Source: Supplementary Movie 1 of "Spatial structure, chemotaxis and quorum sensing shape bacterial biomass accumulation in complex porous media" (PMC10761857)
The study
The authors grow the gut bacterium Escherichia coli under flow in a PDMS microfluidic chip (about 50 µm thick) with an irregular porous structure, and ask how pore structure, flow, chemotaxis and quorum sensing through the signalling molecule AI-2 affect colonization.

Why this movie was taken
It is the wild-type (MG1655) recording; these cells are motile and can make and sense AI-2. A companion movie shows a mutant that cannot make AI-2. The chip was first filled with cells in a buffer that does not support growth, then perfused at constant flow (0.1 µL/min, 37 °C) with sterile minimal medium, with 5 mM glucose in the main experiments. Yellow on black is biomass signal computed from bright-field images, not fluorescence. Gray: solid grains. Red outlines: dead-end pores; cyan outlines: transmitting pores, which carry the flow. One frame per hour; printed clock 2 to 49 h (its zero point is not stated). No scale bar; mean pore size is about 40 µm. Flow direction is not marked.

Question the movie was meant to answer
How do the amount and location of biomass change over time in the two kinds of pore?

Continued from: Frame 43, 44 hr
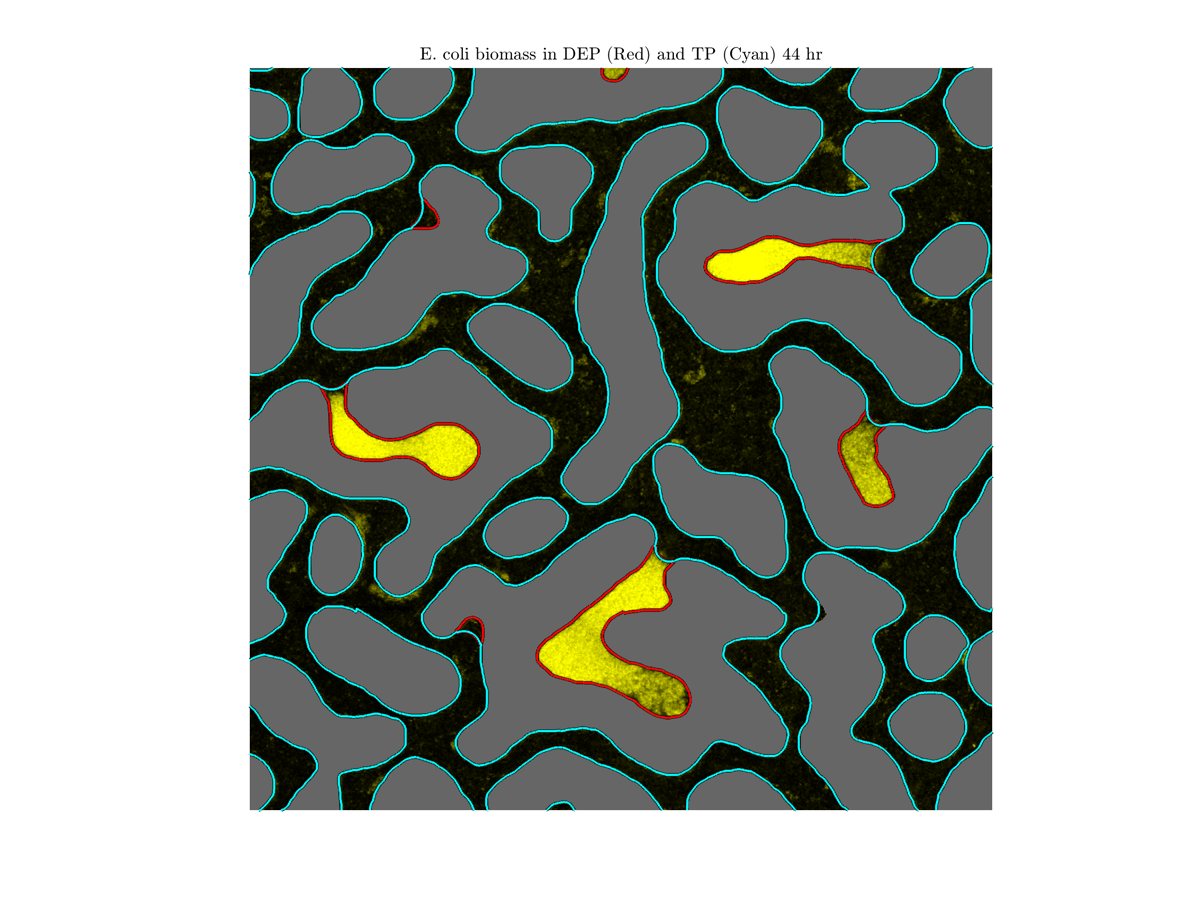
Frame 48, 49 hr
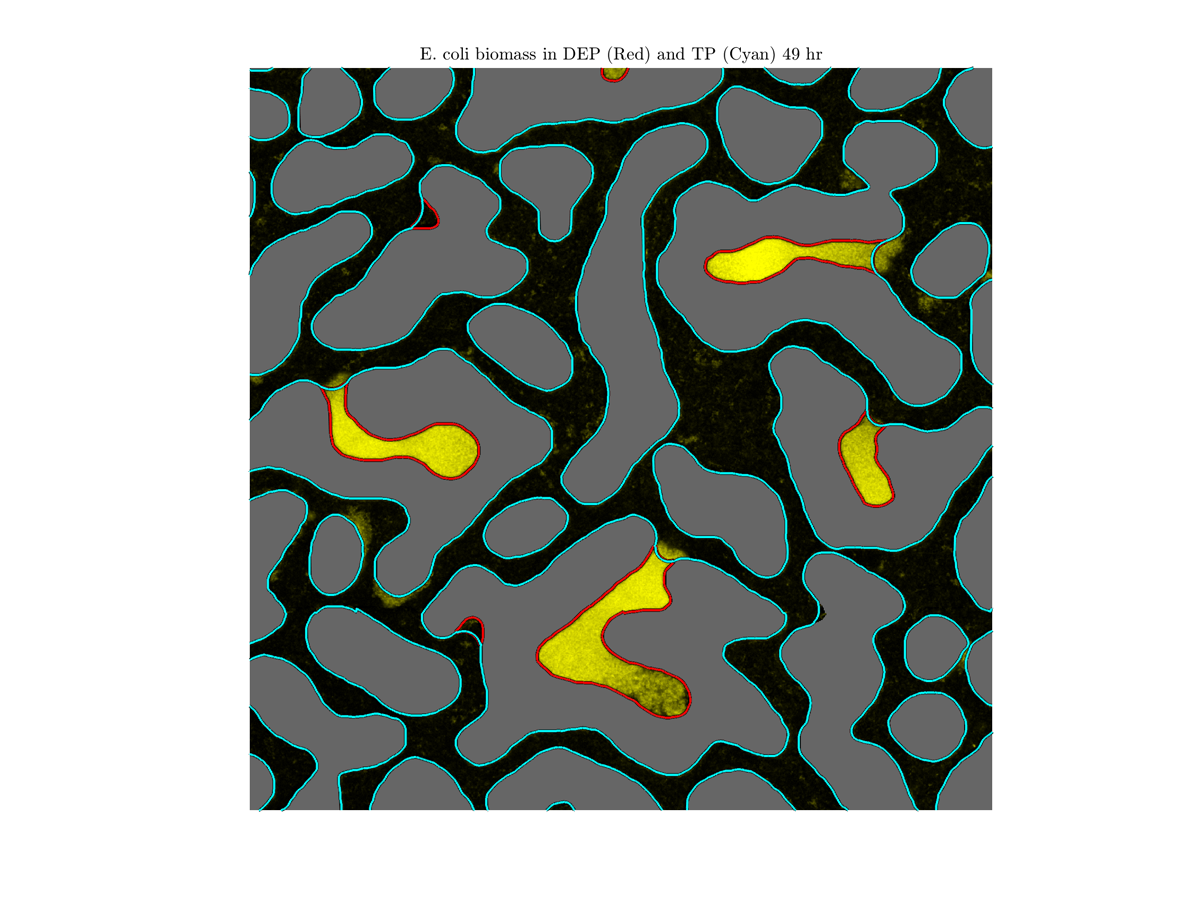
The dead-end communities have filled their shelter and are now pushing into the flow. From about 45 h caps of biomass grow just outside the mouths of the V-shaped and upper pores, followed by the left pore at 46 h, and by 49 h all three bulge into the channel. Cells here meet fresh glucose first, so growth at the mouth probably drives the outgrowth, while cells sticking together or to the wall would resist shear.

The V-shaped pore's blind tip gains nothing and its fine pattern stays frozen, so its cells are probably starved or otherwise arrested while their neighbours at the mouth expand. The short right-hand pore keeps thickening to 48 h and becomes almost uniformly filled, without a clear cap.

Between 48 and 49 h all four larger dead-end pores dim together by about 6 to 10%, while the tip's pattern is unchanged and the caps remain. Such an abrupt, shared drop is more likely a change in imaging or signal scaling than cell loss.

The faint channel haze declines by about a fifth over these five hours, and the central channel patch disappears, while the patches near the small left grains persist. Dense dead-end pores are thus not simply raising cell numbers throughout the channels. Over the recording, shelter has favoured dead-end pores strongly, but this movie alone cannot assign AI-2 its share.

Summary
Two habitats compete for *E. coli* here: transmitting pores, where flow renews glucose but removes cells, and nearly still dead-end pores, where daughters stay and secreted AI-2 can probably build up. For about 8 h neither holds clearly measurable biomass, although a companion single-cell recording of the wild type shows cells already multiplying in a dead-end pore by then. From 8 to 9 h a diffuse haze, probably suspended swimmers, appears in the larger dead-end pores and roughly triples in three of them between 14 and 20 h. Between 21 and 25 h restless clumps form in these three, suggesting loose cell-to-cell sticking. The clumps grow and merge, filling the blind ends of the upper and left pores by about 31 h. The short right-hand pore lags, then fills after about 41 h. From about 36 h the V-shaped pore's blind tip freezes in pattern and soon stops gaining, while the left and V-shaped pores thicken toward their mouths, where glucose enters; the upper pore stays densest at its blind end. From about 45 h, caps of biomass push into the channels. Channel colonies remain small and often temporary. Growth with retention could explain most of this; recruitment by AI-2 may contribute but is not shown in this movie.

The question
Biomass rises strongly in the dead-end pores and only slightly in the transmitting pores. Both are nearly empty at 2 h. The larger dead-end pores read about twice the channels at 14 h, about four times at 26 h and roughly 17 times at 49 h, when they are dense. The channel haze peaks at about 35 to 36 h and then declines by about 30%. Within the dead-end pores, early filling is mostly deep, with later expansion toward and beyond the mouths. Transmitting pores carry sparse speckle plus patches near grain tips, pinches and, late on, dead-end mouths. The movie answers this clearly for the pattern, but only partly for amounts: the signal may not be linear with cell number, the background is not subtracted from these ratios, the brightest areas saturate from about 38 h, and this is one field. It does not identify the cause. In the companion recording of the mutant unable to make AI-2, dead-end pores end only about 1.6 times above the channels, which are widely colonized. That fits a role for AI-2 in the dead-end preference, but it is one recording, and loss of LuxS has also been reported to reduce motility [PMC5056481].

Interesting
First, the V-shaped pore's blind tip stays patchy at 49 h, with the same fine pattern since about 36 h and no gain since about 40 h, while its mouth-side arm is dense. Cells nearer the mouth may take the glucose first; oxygen shortage or waste build-up are alternatives. The arrest is clear, the cause uncertain, and the upper pore does not follow it. Varying glucose and imaging a growth reporter would test this.

Second, two shallow dead-end notches stay sparse or lose their clumps. Shelter may require enough depth to escape recirculating flow. I am moderately confident, with few examples. Chips with graded pore depths, with tracer beads to map flow, would test it.

Third, dense pores grow caps into the channels from about 45 h, so sheltered communities might seed or eventually clog flow paths. The caps are clear, but their origin inside the pores is inferred and seeding is a guess; the channel haze was falling at the time. Photoconverting cells in one pore would trace their descendants, and pressure measurements would detect clogging.

